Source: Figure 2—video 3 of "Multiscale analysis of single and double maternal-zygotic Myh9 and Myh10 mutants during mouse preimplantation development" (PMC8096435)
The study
The authors remove the non-muscle myosin II heavy chains MYH9 (NMHC II-A) and MYH10 (NMHC II-B), singly or together, from mouse embryos and follow development up to the blastocyst stage by live imaging, then staining and genotyping.

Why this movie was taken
It is part of the long-term time-lapse of single mutants. It shows one maternal-zygotic Myh9 mutant (mzMyh9), lacking both the maternal supply (Zp3-Cre deletion in the oocyte) and the embryo's own gene, during the third cleavage wave. Single panel, greyscale, apparently transmitted light; no fluorescent marker is mentioned. The embryo is enclosed in the zona pellucida; parts of neighbouring samples show at the edges. Embryos were recovered at E1.5 and imaged with a 20x objective at three focal planes 10 µm apart; one view is shown. Images every 30 min; the printed clock runs from 0.0 to 10.0 h (its zero point is not defined in the caption). Scale bar 20 µm.

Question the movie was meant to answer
How do the cells of an embryo without MYH9 behave during a cleavage wave?

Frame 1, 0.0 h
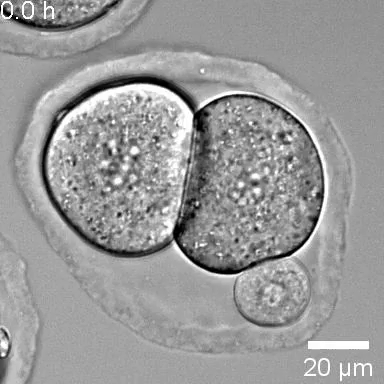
This is a mouse preimplantation embryo inside its zona pellucida, the glycoprotein shell that holds loosely attached blastomeres together. Cleavage normally splits the egg's cytoplasm into smaller cells with little growth. After anaphase, an actomyosin ring constricts each cell, and around the 8-cell stage cortical tension and cadherin adhesion drive compaction. MYH9 is known as a major motor of both processes. This embryo lacks maternal and zygotic MYH9, so the movie asks how well its cells can furrow and separate, perhaps with MYH10 in support.

The third wave would normally take four cells to eight, but only two large blastomeres are visible here, each about 50–57 µm across. That is nearer 2-cell than 4-cell size, and the space around them looks empty in this plane. An earlier division may therefore have failed or been delayed, though a single plane cannot exclude cells elsewhere or show how many nuclei each cell holds. The refractile spots clustered in each cell centre may be nucleoli, which would suggest interphase, and neither cell has a furrow. The cells share a broad, flat contact with notched edges and are not compacted. The small body pressed into one cell is probably a polar body, rather large at about 24 µm, although a fragment is possible.

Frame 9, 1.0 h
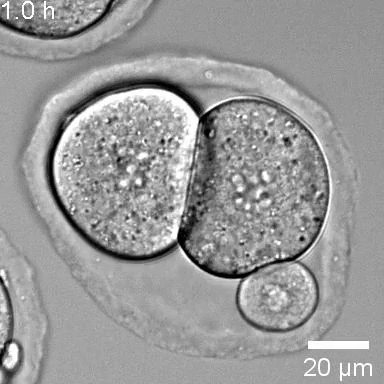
Both large blastomeres appear to remain in interphase, with no sign of mitotic entry or cytokinesis over this hour. The refractile spots stay clustered at each cell centre while the surrounding granules rearrange, which supports the idea that they are nucleoli held together inside a nucleus. In the blastomere touching the small body they now stand out as a group about 13 µm across, a plausible size for a single nucleus, though a small focus shift may explain the clearer view. At mitotic entry nucleoli normally disassemble and the cell rounds up; neither happens here.

The cells also keep their broad contact and open notches, so compaction has not begun. Their smooth, steady outlines suggest that the cortex still carries enough tension to hold its shape without MYH9, perhaps through MYH10, but this is not a test of furrowing. The small body still indents its neighbour, consistent with higher internal pressure in the smaller, more curved body.

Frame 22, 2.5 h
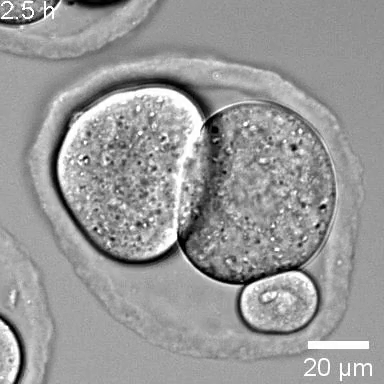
Both blastomeres have probably entered mitosis, nearly together. The nucleolus-like spots still mark each cell centre at 2.0 h, then disappear from both by 2.5 h, fitting nucleolar disassembly and nuclear envelope breakdown. At this stage mammalian cells normally stop rRNA synthesis and release nucleolar contents into the cytoplasm (PMC3347620). In the blastomere touching the small body, a smoother central region with few coarse granules remains, perhaps where a spindle is assembling and excluding organelles. Defocus alone could hide nucleoli, but the coarse granules around them stay sharp and both clusters go at the same step.

Mitotic rounding is not evident: the cells keep their flattened contact and open notches. That contact now appears as two separate edges, which probably means it is tilted to the view rather than bulging under new pressure. The small body's dent in its neighbour has become shallower since about 1.5 h, before the nucleoli vanished, so mitotic stiffening need not be its cause. Neither cell shows a furrow yet, so cytokinesis remains untested.

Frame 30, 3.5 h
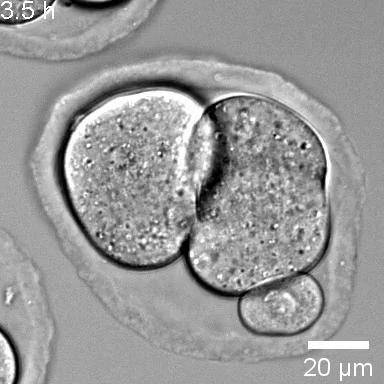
The blastomere touching the small body has probably passed anaphase and begun cytokinesis. It still looks mitotic at 3.0 h, but by 3.5 h it has lengthened from about 63 to 67 µm and narrowed at mid-length from roughly 48 to 43 µm. A sharp notch has appeared on its free side, with a matching inward bend at the contact opposite. This fits a furrow positioned by the anaphase spindle, through RhoA and actomyosin in other cells. The equatorial cortex can therefore start constricting without MYH9, probably driven by MYH10, about 1 to 1.5 h after the nucleoli vanished. The notch is still shallow, so whether the cell can finish dividing remains open.

The partner has no clear furrow, so it may be slightly behind or dividing out of this plane; its contact side seems to follow its neighbour's new bend. The cell lengthens into division without first having become visibly rounder.

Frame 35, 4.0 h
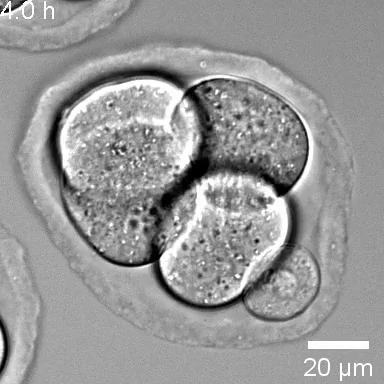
Both blastomeres now appear to have cleaved or nearly so, taking the embryo from two cells to about four. The blastomere touching the small body has deepened its shallow furrow of 3.5 h until it looks like two rounded daughters, each roughly 37-42 µm across, close to what an even split of a 54 µm cell would give. Its furrow therefore ingressed substantially within 30 minutes without MYH9, probably using MYH10. The daughters overlap by about 10 µm in the view, however, so this is a projection of two rounded ends: an open neck or cytoplasmic bridge could lie hidden between them, and neither ring closure nor abscission can be judged.

The partner is also dividing, with a new notch on its free side and two outlines overlapping inside it. Its division plane is probably oblique to the view, so its furrow may not be fully closed, but it lagged by no more than about one interval.

Two dividing cells making four is numerically a second cleavage. If this really is the third wave, an earlier cytokinesis may have failed or been delayed, so MYH9 loss need not block every division.

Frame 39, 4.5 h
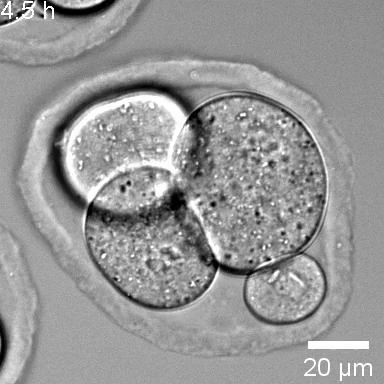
The blastomere touching the small body has apparently failed cytokinesis: its two daughters have merged back into one cell. The division between them at 4.0 h is gone, and a single smooth outline of about 51 by 59 µm, close to the parent's size, encloses continuous granular cytoplasm. The furrow was therefore probably unclosed or unstable, with its open neck hidden by overlap. Without MYH9, the ring may constrict quickly but fail to hold or seal the last bridge, letting cortical tension and pressure reopen it. In mouse zygotes with another division defect, blastomeres formed transiently in this way and collapsed back into binucleate cells (PMC12339001). If its chromosomes had separated, this cell may now be binucleate or polyploid, though no nuclei can be resolved with confidence. A daughter hidden by rotation is possible, but the large size argues against it.

The partner has meanwhile separated into two rounded cells, about 40 and 43 µm across, with a clear boundary between them. The lower-lying daughter near the small body already holds a few faint ring-like bodies, perhaps nucleoli re-forming. The embryo thus has three cells, not four, and division is unreliable rather than blocked. A similar earlier failure could explain its low starting number.

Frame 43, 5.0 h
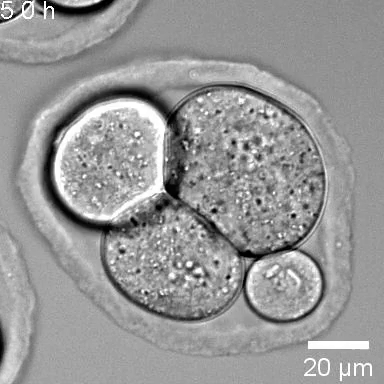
The three cells are settling after mitosis: the partner's two daughters remain separate, and the other blastomere remains one undivided cell. At 4.5 h the daughters overlapped in the view, but now they share a straight boundary, and all three cells meet at a three-way junction with flatter contacts. Cell rearrangement, relaxation after division and cadherin adhesion could all contribute, though some rotation probably makes the contacts clearer. Deep notches between the free surfaces show that the embryo is not compacted.

The undivided cell still measures about 52 by 56 µm with no furrow. By diameter, its volume is close to that of the two daughters combined (about 38 and 44 µm), which supports failed cytokinesis over a hidden daughter.

Nuclei are probably re-forming in both lineages. The daughter beside the small body now shows a clear cluster of refractile spots, and the undivided cell shows one off-centre group of about five darker spots, roughly 10 µm across, both plausible sets of nucleoli and so a return to interphase. A second group is not visible in the undivided cell, so whether it is binucleate remains unknown.

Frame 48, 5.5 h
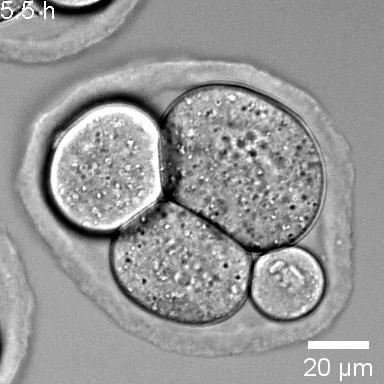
The three cells have kept their identities, with no renewed furrow and no further fusion, so both outcomes of the last division now look stable. The partner's daughters have stayed separate for an hour, which suggests their cytokinesis held without MYH9. The other blastomere remains undivided at about 53 by 54 µm.

The cells are mainly rearranging: the daughter beside the small body has shifted toward it, and the two now share a flatter contact, while the three-way junction persists. Adhesion or crowding inside the zona could do this, although a small rotation of the whole group would look similar. Open notches remain between the free surfaces, so compaction has not begun.

The refractile cluster in that daughter has faded to faint ring-like spots, probably through defocus, so its return to interphase is still tentative. The undivided cell keeps its one off-centre group of darker spots, now about 15 µm across and probably nucleoli, so a nucleus has likely re-formed there; the plane cannot show whether a second lies elsewhere.

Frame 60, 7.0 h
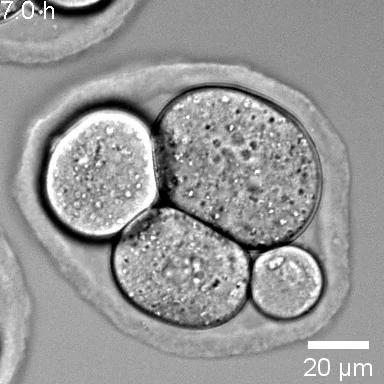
The three cells have probably returned to interphase, with nuclei re-formed after the last division. In the daughter beside the small body, a central cluster of refractile spots is clear again from 6.0 h and persists to 7.0 h. Its fading at 5.5 h was therefore probably defocus, and nucleoli inside a new nucleus remain the best reading. The other daughter has gained one prominent off-centre refractile body, present at both 6.5 and 7.0 h; this is perhaps a nucleolus, though without a surrounding cluster its state is less certain.

The undivided cell holds a persistent off-centre group of about five darker, rounded spots, roughly 15 µm across, which probably are nucleoli too. Only one group is evident, so its chromosomes may have re-formed as a single polyploid nucleus, but a second nucleus at another depth would be missed.

The undivided cell is still about 55 µm at its longest, with no new furrow, 2.5 h after its daughters apparently merged. Contacts and open notches have barely changed, so the three-cell state is stable and compaction has not begun.

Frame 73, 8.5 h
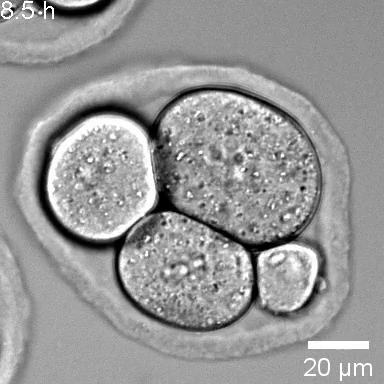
The small body, probably a polar body, is starting to degenerate, while the three blastomeres stay in interphase. It was still nearly round at 7.5 h, but by 8.0 h a bleb of about 4 µm had appeared on its free side, and by 8.5 h the body is angular, its width down from about 23 to 20 µm, and its interior slightly paler. A bleb forms where membrane parts from a weakened cortex, so the loss of roundness suggests failing cortical support. Its projected area has dropped by about a tenth, which could be volume loss, but rotation of a misshapen body would look the same. Polar bodies are normally destined to degenerate (PMC3179692), so this need not reflect MYH9 loss. A transient shape change remains possible, as does a dying cell fragment.

The undivided cell and the daughter beside the small body keep their nucleolus-like clusters, each still a single group. In the undivided cell the dark spots are now fewer and larger, perhaps because nucleoli are fusing as interphase proceeds, although focus also changes their appearance. That cell has no new furrow, so its failed cytokinesis is holding after 4 h. The other daughter keeps its off-centre refractile body, now seen for 2 h, which supports a nucleus there too. Compaction has not begun.

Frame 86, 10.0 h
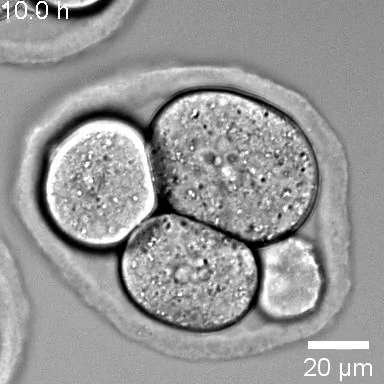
The small body is continuing to deform, probably degenerating, while all three blastomeres hold the outcome of the last division. Its narrowing reached about 17-18 µm by 9.5 h, but by 10.0 h it has widened to about 21 by 26 µm with a lumpy, ragged edge, and the bleb is no longer evident. Its projected area fell by almost a third and then returned to its starting value, so steady shrinkage is not supported; failing cortical support with irregular blebbing or swelling fits better, although rotation could contribute. Its interior has become paler since 9.0 h and its refractile rods can no longer be made out, which also fits breakdown of its contents.

The undivided cell, about 55 µm at its longest, still has one nucleolus-like group and no furrow 5.5 h after its daughters merged, so its failed cytokinesis is lasting. The daughter beside the small body keeps its cluster too, consistent with interphase. The other daughter still holds its single off-centre refractile body, tracked in every image since 6.5 h, so it probably has a nucleus as well. Open notches show no compaction. Here, one division succeeded and one apparently failed, so without MYH9, furrowing is possible but completion is unreliable, probably with MYH10 providing partial support.

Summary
Cleavage partitions egg cytoplasm: after the spindle separates chromosomes, an actomyosin ring must constrict the cell and hold until abscission. This embryo, lacking MYH9, starts with two large blastomeres where the third wave would normally begin with four, so an earlier division may have failed or been delayed. Both blastomeres keep nucleolus-like clusters until 2.0 h, then lose them by 2.5 h, suggesting nearly simultaneous mitotic entry. The blastomere touching the small body forms a shallow furrow at 3.5 h and looks like two overlapping daughters at 4.0 h, but by 4.5 h it is one large cell again. Its partner starts furrowing at about 4.0 h and has two separate daughters by 4.5 h. The resulting three cells persist to 10.0 h. Nucleolus-like groups reappear in the undivided cell and one daughter by 5.0 h, and a single refractile body persists in the other daughter from 6.5 h, suggesting interphase. The cells flatten their contacts but do not compact, and the probable polar body deforms from 8.0 h. MYH10 probably supplies the remaining contractility.

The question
The movie answers this partly. Without MYH9, blastomeres can apparently enter mitosis, furrow 1 to 1.5 h after the nucleoli vanish and sometimes divide, but completion is unreliable. The furrow is visible at 3.5 h; one apparent failure and one success are visible by 4.5 h, and both outcomes hold to 10.0 h. The starting two cells at 0.0 h and the final three fit repeated cytokinesis failure, although delayed cleavage could also explain the low starting number. In the paper's companion movie, a wild-type embryo and another mzMyh9 embryo both start the third wave with four cells and divide further, the mutant to at least seven visible cells, so failure is not inevitable without MYH9. The wild type there is smoothly compacted 6 h after that wave, whereas this embryo keeps open notches 5.5 h after its division; its low cell number makes that comparison inexact. Single embryos cannot show how often division fails or whether MYH9 loss caused this failure. Without DNA or membrane labels, chromosome segregation, ploidy and abscission remain unknown, and 30 min intervals miss ring dynamics.

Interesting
1. The failed furrow seems to form and regress between 3.5 and 4.5 h. MYH9 may matter more for stabilising the ring than for starting it. A double Myh9;Myh10 mutant in a companion movie likewise furrows and largely relaxes within 30 min. Confidence is moderate, since overlap could have exaggerated the separation at 4.0 h. Imaging membrane, actin and MYH10 every minute in three dimensions would test this.

2. The undivided cell shows one nucleolus-like group from 5.0 to 10.0 h rather than two, whereas that double mutant shows two separate groups after its furrow regresses. Its chromosomes may have re-formed one polyploid nucleus, or segregation may have failed too. Confidence is low, because another nucleus could lie outside the plane. Live H2B and lamin imaging, then chromosome counts, would decide.

3. The small body is about 24 µm wide, large for a polar body, and becomes ragged by 10.0 h. Loss of maternal MYH9 might make meiotic division less asymmetric, with later degeneration that could be unrelated. Confidence is low; it may be a fragment. Measuring polar bodies from mutant and control oocytes, with DNA and caspase staining, would test both ideas.

